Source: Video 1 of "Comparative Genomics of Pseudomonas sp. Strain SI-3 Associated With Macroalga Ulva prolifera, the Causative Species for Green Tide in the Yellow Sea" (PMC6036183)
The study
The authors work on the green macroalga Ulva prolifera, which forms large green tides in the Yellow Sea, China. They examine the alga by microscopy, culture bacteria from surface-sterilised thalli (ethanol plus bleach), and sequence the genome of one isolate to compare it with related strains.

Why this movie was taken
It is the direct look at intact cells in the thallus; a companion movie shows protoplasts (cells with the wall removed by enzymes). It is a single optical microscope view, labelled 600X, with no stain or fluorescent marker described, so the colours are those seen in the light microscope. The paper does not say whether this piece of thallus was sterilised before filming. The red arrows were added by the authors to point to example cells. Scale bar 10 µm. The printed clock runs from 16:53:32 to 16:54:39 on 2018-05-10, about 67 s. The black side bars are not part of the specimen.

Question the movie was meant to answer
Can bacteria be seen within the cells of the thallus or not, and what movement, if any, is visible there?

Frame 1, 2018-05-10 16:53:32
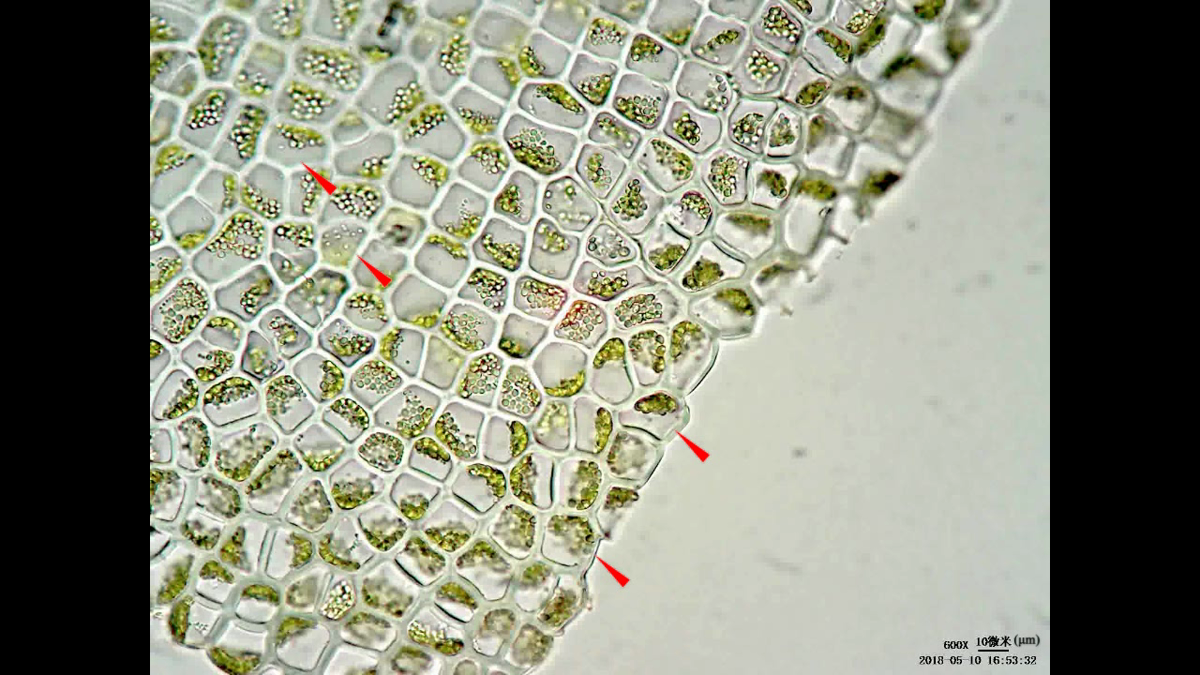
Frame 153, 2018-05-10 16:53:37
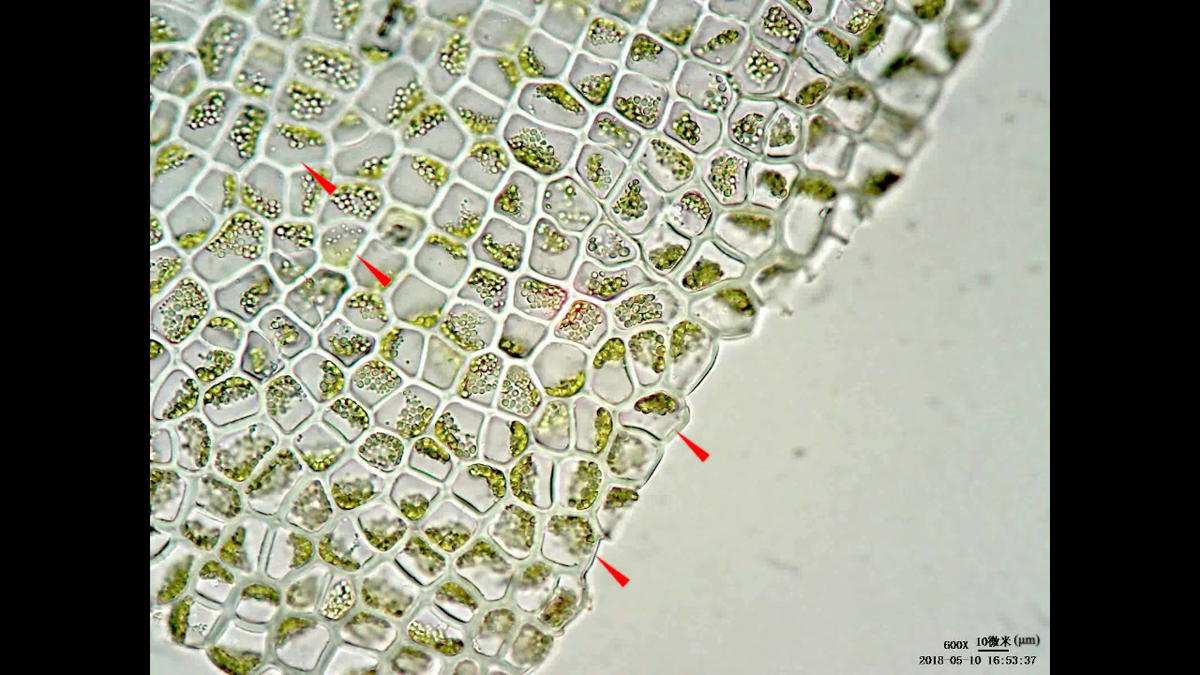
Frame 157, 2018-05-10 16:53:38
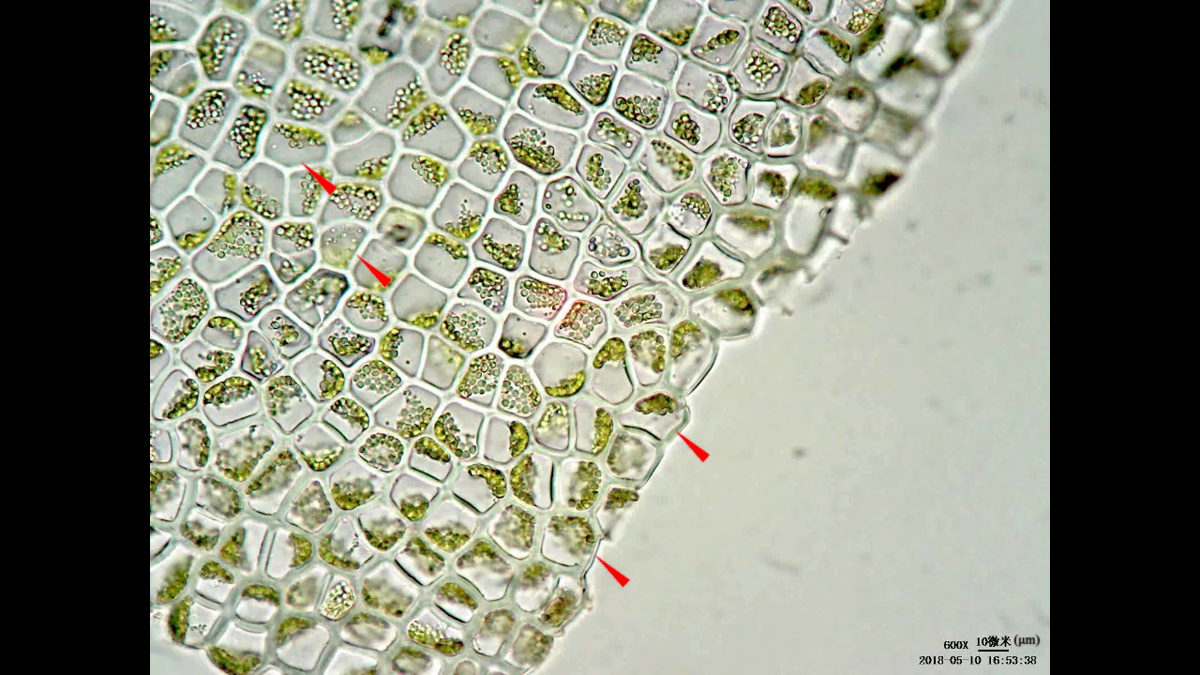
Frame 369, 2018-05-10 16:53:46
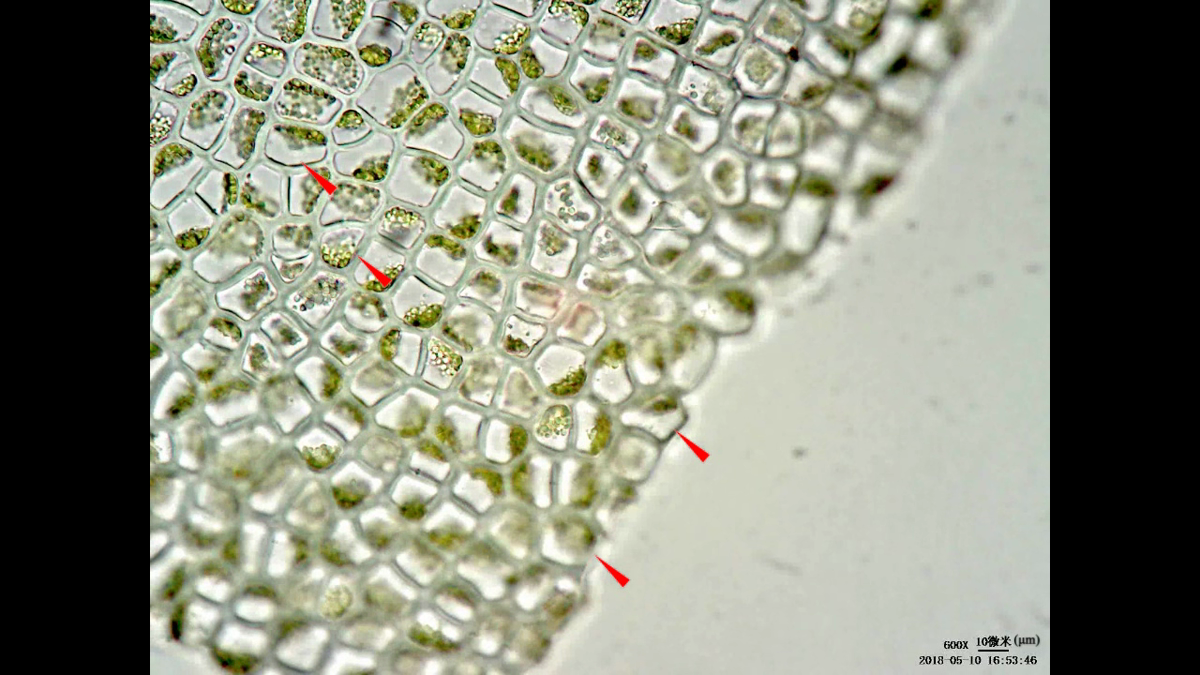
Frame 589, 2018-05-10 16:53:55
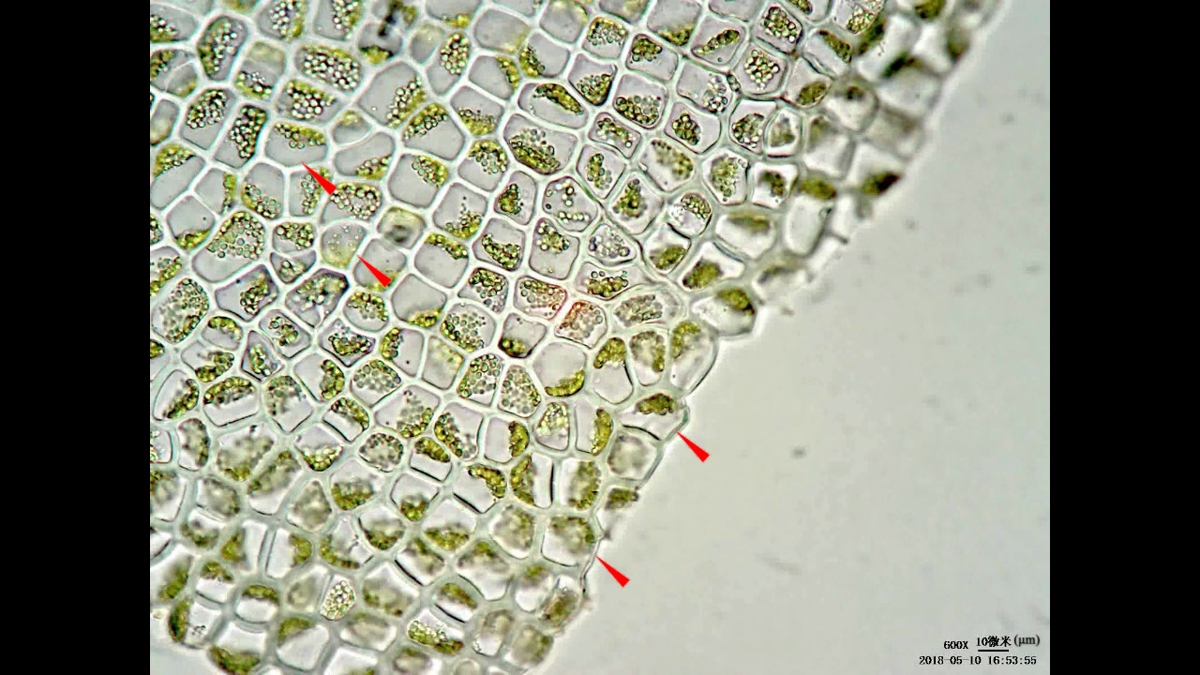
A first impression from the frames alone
Speck-sized bodies wander freely inside the outlines of apparently closed cells, with random rather than swimming motion. In the earlier tracking, specks of about 1 µm cover about 1 µm in a second and up to 4-5 µm in several seconds, with turning paths, while chloroplast granules beside them stay put. Several share their cell's focal level. The spread, about half that of a free 1 µm sphere in water, fits passive diffusion in watery, slightly crowded or confined fluid, probably vacuolar sap. Non-motile bacteria are one reading. Loose reserve granules, polyphosphate bodies or mineral crystals are equally possible; other algae (for example Closterium) have vacuolar crystals that show Brownian motion. The movie therefore shows loose bodies but does not identify them.

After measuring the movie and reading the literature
Specks in seaweed cells wander, cause untested
Micron-sized specks move inside the outlines of Ulva cells; the one best-tracked speck moved like a passively drifting particle rather than a swimmer, but two others did so only in part, and the movie cannot show whether any of them are bacteria.

What is missing comes first. No killed control, stain, probe, vacuole dye or depth calibration exists, so the specks cannot be identified. The one test that could refute passive motion, a superlinear spread, came out against it for part of the data.

The source paper presents this movie as showing 'highly moving bacteria' inside Ulva prolifera. The specks are real and move. In the upper arrowed interior cell a speck about 1 µm wide wanders while granules on the chloroplast stay put; in the upper arrowed marginal cell two specks wander and a third sits almost still by the wall. Attached granules give D of 0.002 µm²/s or less, the two best-tracked specks 0.20 and 0.25. Neighbouring specks move independently, so stage motion is not the cause.

Of three tracked free specks, one, speck A, meets every expectation of a confined passive particle for 22 s: linear early spread, no step memory, near-Gaussian steps and a plateau. Its rate is about half that of a free 1 µm sphere in water. Simulated swimmers at 3 µm/s or more would have looked different. The interior speck agrees at short lags but spreads faster than linearly at longer ones. Speck B is poorly tracked early and later drifts one way at about 0.5 µm/s for 14 s, exponent about 1.4. Settling, slow flow, streaming, chance or weak self-propulsion could each do this; none was tested. So 'random rather than swimming' is shown for one speck, likely for a second and open for the third. In the lower arrowed cell a dark body is hindered (D 0.02), and in the second interior cell bodies rearrange by eye.

The interior speck reverses contrast near the focus of the wall and changes depth relative to the granules. With its confinement this favours a place inside the cell, without proving it; that the fluid is vacuole is inferred.

In the single protoplast movie a large particle and small specks also jitter without step memory. That gives no sign that bacteria push the large one, but frame rate is unknown and the small tracks are short and capped.

The specks flip contrast like attached granules and are near the size of the smaller ones, which suits loose inclusions; resting bacteria would look the same. The nearest known work is banana, where similar particles were argued to be bacteria from staining, with grape cultures and Bryopsis also relevant. What is left as new is a measured caution about the words 'highly moving', from three specks in two cells.

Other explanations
Identity and activity (sum to 100%):
1. Loose reserve granules, polyphosphate, lipid or crystals: about 70%. For: contrast flips like attached granules; width 0.9-1.0 µm near the smaller measured granule, 1.05 µm; fixed, hindered and free bodies coexist. Against or untested: no stain; a dense starch grain should settle, not tested.
2. Non-motile bacteria in the cell: about 20%. Same size and D expected; FISH shows intracellular bacteria in Bryopsis. No stain or probe here.
3. Self-propelled bacteria (the authors' 'highly moving bacteria'): about 10%. For: B's 14 s one-way drift and superlinear MSD, interior long-lag rise, isolated fast steps. Against: A's speed and step memory; the drift is 0.5 µm/s, below the 3-20 µm/s simulated. Swimmers below 3 µm/s or with run times other than 1 s were not simulated, and a fast body could escape the 5 px search.

Mechanism and location, separate from identity:
4. Streaming, settling or slow flow as a contributor: about 30%, from B's drift. Against for A and B early: uncorrelated steps.
5. Outside the cell, on the wall or in the mounting water: about 7%. Against: confinement to the outline, focus with the wall. No calibrated z-stack.
6. Stage drift or compression causing the wandering: below 2%; granules in the same cells stay still. Focus does cause contrast flips and track losses.

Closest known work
Nearest: PMC4038436 (banana, passages opened): micro-particles of 1 µm or less in living cells and protoplasts with motion reminiscent of Brownian motion, argued to be bacteria from vital and SYTO-9 staining; motion fell on fixation or staining. Same: bright-field bodies in closed cells and the same dispute. Differs: land plant, staining tests. Left as new: tracked D, step memory and swimmer comparison for a few specks in Ulva; no new kind of phenomenon.

PMC6036183 (source, opened): same specks, read as moving bacteria, no motion analysis in the passages read.
PMC7912260 (grape and other cell cultures, passages opened): intracellular, some vacuolar, motile micro-particles first resembling Brownian motion; DNA stain, TEM, FISH.
PMC3196581 (Bryopsis, passages opened): FISH of bacteria in the cytoplasm; cites earlier microscopy in vacuoles. No motion.
PMC8878427 (Ulva prolifera, passages opened): endophytes inferred from community DNA, no view inside a cell in the passages.
Closterium vacuolar crystals: one search found no open paper on their Brownian motion; an untested lead.

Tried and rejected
Speck A in its dark-contrast phase (frames 1333-1567): the tracker latched on a fixed dark chloroplast edge; the repair failed in a check and calls ran out. A check 'dark phase' numbers and signed-contrast curves for A after about frame 1270 and the interior speck after about frame 200 are discarded; a check images were used instead. The bright interior track after frame 172 jumps to fixed features. Speck B's first track ran into the next cell and was truncated. Granule gr_int3 sits on the red arrow and was not used as a control. gr_int2 has no usable width. The wall speck's exponent 3.18 reflects a few jumps. D for Video 2 not attempted, frame rate unknown.

